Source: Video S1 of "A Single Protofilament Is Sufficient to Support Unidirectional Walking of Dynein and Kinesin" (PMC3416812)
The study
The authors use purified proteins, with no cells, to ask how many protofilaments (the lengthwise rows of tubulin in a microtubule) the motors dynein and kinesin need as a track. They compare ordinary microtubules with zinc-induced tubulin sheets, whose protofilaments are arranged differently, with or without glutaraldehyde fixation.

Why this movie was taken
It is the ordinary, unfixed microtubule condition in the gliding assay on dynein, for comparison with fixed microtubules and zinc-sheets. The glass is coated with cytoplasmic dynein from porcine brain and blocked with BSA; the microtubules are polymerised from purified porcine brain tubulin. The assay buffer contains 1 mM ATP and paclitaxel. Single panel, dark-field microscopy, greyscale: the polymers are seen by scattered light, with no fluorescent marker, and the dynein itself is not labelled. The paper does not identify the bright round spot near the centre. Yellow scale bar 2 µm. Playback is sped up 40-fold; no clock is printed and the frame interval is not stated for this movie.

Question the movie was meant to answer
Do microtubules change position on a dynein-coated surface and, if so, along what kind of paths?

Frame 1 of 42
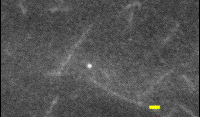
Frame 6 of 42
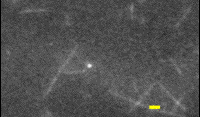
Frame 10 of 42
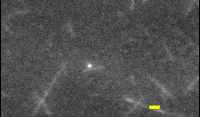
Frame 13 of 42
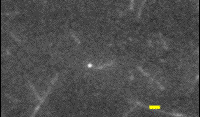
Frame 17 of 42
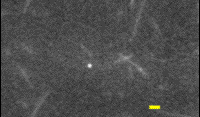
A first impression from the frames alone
Gliding microtubules turn almost always to their own left, whatever their heading. Seen: filaments heading down, right, up-left and up all curve counterclockwise as displayed. The short one from the upper edge starts downward and ends rightward. The one from the left edge starts down-right and ends slightly upward. The 6 µm filament turns from up-left toward left, and the 10–11 µm one from up toward up-left. The first 11 µm filament and the early long curved filament bend weakly in the same sense. Because the headings differ, flow or drift along one direction cannot produce a common turning sense. Known: an off-axis component of stepping can rotate gliding microtubules about their axis, and gliding filaments normally wander to both sides. Inference: dynein's push may have a small chiral bias that steers the free leading tip, or the lattice may have an intrinsic twist or curvature that the motors convert to path curvature. The sample is small and image mirroring is unknown, so the absolute handedness is open. One faint filament passing the bright spot may be an exception.

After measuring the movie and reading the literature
Dynein-driven microtubules turned mostly left in one field
In this one movie 9 of 13 well-tracked microtubules gliding on brain dynein turned left on the screen, but some of those turns are within error and one microtubule clearly turned right, so a true handedness of the motor is not established.

Microtubules pushed by surface-bound dynein steer by their free leading tip. If the motors pushed slightly sideways in a consistent sense, filaments would drift to the same hand whatever their heading. The first reader proposed this from still frames. The tests that would decide it (many filaments, other fields, calibrated mirroring, a marker of axial rotation) cannot be run on this material.

I tracked sixteen filaments and measured how the axis turned per micrometre travelled. Of 13 with paths of at least 4 µm, 9 are left in sign: 7 clearly, 2 within error. Two more are flat, one is weakly right, and one turns right plainly over 12.6 µm. "Almost always" is therefore too strong. The first 11 µm filament is straight within error, while the suspected exception at the bright spot turns left overall.

The tests disagree. The sign test is p=0.27; the path-weighted mean, +0.021 rad/µm, has sign-flip p=0.029 and a bootstrap interval excluding zero, but falls to +0.010, p=0.11, without the two short filaments F and G. All are post hoc. Image rotation and drift are excluded, and the left term survives a heading fit (+0.022±0.007). So a net left turn in this field is seen; its cause is untested.

Wider evidence is thin. On dynein, two fixed microtubules went opposite ways overall; the kinesin movie could not be counted. The paper calls microtubule paths mostly straight and reports curvature without sign (Fig S3). Of eight dynein paths in Fig 2A, read by eye, 6 are plus, mostly by 5° or less, and the net is 21° over about 250 µm, 0.0015 rad/µm, not different from zero. That speaks against a bias as strong as this field's, but does not exclude a weak one.

I favour chance wandering in one field (about 65%), with chiral steering by dynein possible (about 25%). Porcine cytoplasmic dynein is known to rotate gliding microtubules about their axis (PMC4569553). Outer-arm dynein makes them turn left with a 235 µm radius, which its authors suspect is special to axonemal dyneins (PMC9537190). If confirmed, what is new here is only the motor: a known kind of turning extended to cytoplasmic dynein. Nothing in this movie shows axial rotation or tip steering, and mirroring is unknown, so neither mechanism nor absolute handedness can be read. The cheap decisive test is to put the sign back into the authors' existing curvature data.

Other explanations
1. Motor-borne chiral steering of the leading tip, about 25%. For: heading-independent constant +0.022±0.007; porcine cytoplasmic dynein rotates gliding microtubules, median pitch 1.4 µm; outer-arm dynein gives left-curving gliding. A bias of that outer-arm size (radius 235 µm, about 0.004 rad/µm) would not be excluded by my rough reading of eight paths in Fig 2A (inference). Against: the bias of this field's size is not in Fig 2A; S2 is mixed; one clear right-turner; no axial marker, so untested.
2. Intrinsic bend or twist of individual microtubules, about 5% as the cause of a common sense. For: steady curves of E, H, I. Against: rotation with 1-2 µm pitch should average out a fixed bend, and random bends give both signs. Untested.
3. Local flow, surface gradient or camera effect, about 5%. For: the cosine-of-heading term is nearly 2 SE. Against: a single flow direction predicts both senses; specks do not move.
4. Tracking or selection bias. Methods agree in both directions and also return right turns (P; fixed filament G1), but seeds and choice of filaments were by hand and not blind, so selection is a residual risk included in the 65%.

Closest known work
Nearest: PMC9537190 (passages opened): Tetrahymena outer-arm dynein, gliding microtubules turn left, +3.4° per minute, radius about 235 µm, n=458 angles; the authors suggest this may be unique to axonemal dyneins. Same: counterclockwise sense, gliding assay. Left as new if real: the motor, cytoplasmic dynein. Differs: nominal radius about 47 µm, 13 filaments, one field, unknown mirroring. It cites Chlamydomonas inner-arm dyneins (Kikushima and Kamiya) with the opposite sense; not opened.
PMC4569553 (passages opened): porcine cytoplasmic dynein rotates gliding microtubules, median pitch 1.4 µm; handedness not given by the method; path turning not reported in the passages read.
PMC4137274 (passages opened): yeast cytoplasmic dynein beads follow helices of both hands, net right-handed preference claimed; not path curvature.
PMC3416812 (source): unsigned curvature only.
Searches 24-27, 29-31, 38 found no signed path turning on cytoplasmic dynein in the open subset; paywalled work was not searched.

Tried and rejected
Image rotation or drift: rejected by four fixed specks. Seed bias in angle: not found. Single-direction flow as sole cause: not supported. Dependence on filament length: none, Spearman 0.02. Kinesin S5 was too crowded for a useful sign count. An early count of 12 left against 2 right (p=0.013) was dropped because it counted very short or insignificant paths. A polynomial motion estimate gave F a 101° turn where the axis turned about 56°; the axis value is used. Right-edge clutter and several faint short filaments could not be tracked and were left out, so the 13 are not the whole field.

